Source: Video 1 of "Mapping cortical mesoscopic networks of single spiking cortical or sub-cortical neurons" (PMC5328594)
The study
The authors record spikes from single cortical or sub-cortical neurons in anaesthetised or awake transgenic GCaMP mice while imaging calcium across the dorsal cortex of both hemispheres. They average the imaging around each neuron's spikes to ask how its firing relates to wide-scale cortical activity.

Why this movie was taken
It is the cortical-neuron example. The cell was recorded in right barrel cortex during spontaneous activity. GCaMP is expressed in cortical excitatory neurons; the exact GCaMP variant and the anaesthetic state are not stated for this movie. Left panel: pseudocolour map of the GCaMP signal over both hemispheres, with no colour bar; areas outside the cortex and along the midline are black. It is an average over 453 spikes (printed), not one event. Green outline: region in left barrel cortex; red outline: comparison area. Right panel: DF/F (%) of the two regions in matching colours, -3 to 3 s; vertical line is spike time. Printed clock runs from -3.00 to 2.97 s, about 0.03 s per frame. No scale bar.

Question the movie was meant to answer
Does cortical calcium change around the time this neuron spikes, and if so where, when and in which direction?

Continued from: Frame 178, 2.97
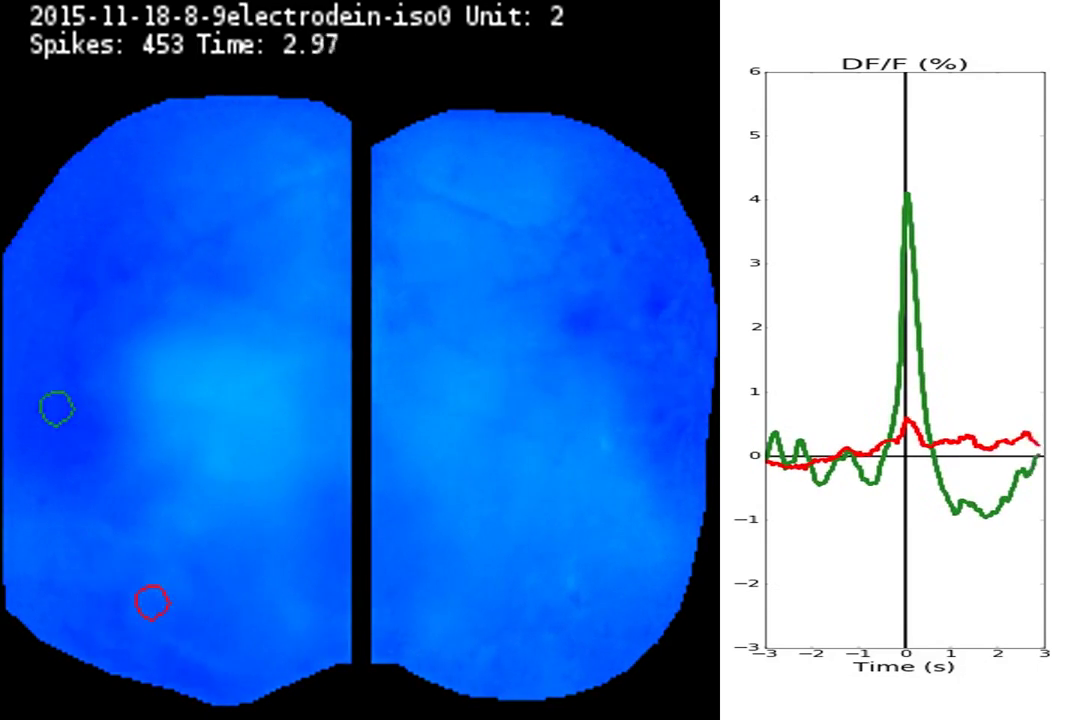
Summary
Barrel cortex exchanges excitation with its opposite partner and with motor cortex. GCaMP reports the pooled calcium of their excitatory neurons, and averaging over 453 spikes keeps what consistently accompanies this cell's firing. From -3 to about -0.7 s, the left barrel region only fluctuates by about 0.4%. It starts to rise roughly half a second before the spike. Both barrel fields and both frontal foci, probably whisker motor cortex, then climb almost together, passing half-height near -0.04 s. The left region peaks near 4% at about 0.07 to 0.10 s, then falls as firing drops and calcium is cleared. Meanwhile, activity spreads: medial somatosensory cortex peaks near 0.3 s and the probable retrosplenial strip near 0.34 s, on both sides. The left region crosses zero near 0.65 s and undershoots, reaching about -0.9% near 1.1–1.15 s and -0.95% near 1.75–1.8 s, before returning to average near 2.9 s. Reduced excitation and increased blood volume could both contribute. Frontal and medial cortex brighten again near 1.4 s, followed by the retrosplenial strip near 1.65 s; medial cortex rises again near 2.2 s and at the end.

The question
Yes: cortical calcium changes around this neuron's spikes, and the movie answers where, when and in which direction fairly clearly. A bilateral increase, strongest in left barrel cortex and weaker in right barrel and both frontal areas, builds before the spike and peaks just after it (0.07 and 0.17), then passes to medial and midline cortex (0.27, 0.40). A regional decrease follows, from about 0.65 to 2.9 s, deepest in left barrel cortex (1.18, 1.85); by 2.97 it has ended. The comparison area rises only to about 0.6%, so the main response is selective. The answer is partial on reliability and cause: the plot has no error bars or shuffled-spike control, and averaging shows correlation, not that this neuron drives the network.

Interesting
1. The left barrel field responds more strongly than the recorded right side, about 3.9% against 2.7%. Callosal or shared thalamic drive could explain its activation, but electrode shadowing or tissue disturbance probably reduces the right signal. I am confident of the asymmetry, not its cause. Recording from the left, imaging before electrode insertion, or silencing callosal input would test it.

2. The left barrel dip lasts more than two seconds, is largest where the surge was strongest, and carries ripples. In other work, uncorrected GCaMP signal peaks and then dips below baseline as the blood response peaks, with vessel-shaped artefacts (PMC5003860). Here, vessel-shaped lines emerge across frontal cortex after the surge, are clearest near 1.5 s and persist, so I am fairly confident that blood contributes somewhere in the field. How much of the barrel dip it explains is uncertain. In a same-day recording around a thalamic neuron's spikes, the left barrel region also dips by about 0.9%, with a vessel-shaped pattern and no large surge before it. Reflectance correction, GFP control mice, multiunit recording and unfiltered data would separate blood from lost excitation.

3. Activity repeatedly reaches the retrosplenial strip 0.15 to 0.3 s after sensorimotor cortex: twice before the spike, after the surge, and near 1.65 s. This could mean delayed recruitment along a lateral-to-midline path. I am fairly confident of the order after the surge, but only weakly of any rhythm, because the rises near -2.8 and 2.2 s had no such sequel. Single-event analysis, spike shuffling and silencing barrel cortex would test it.

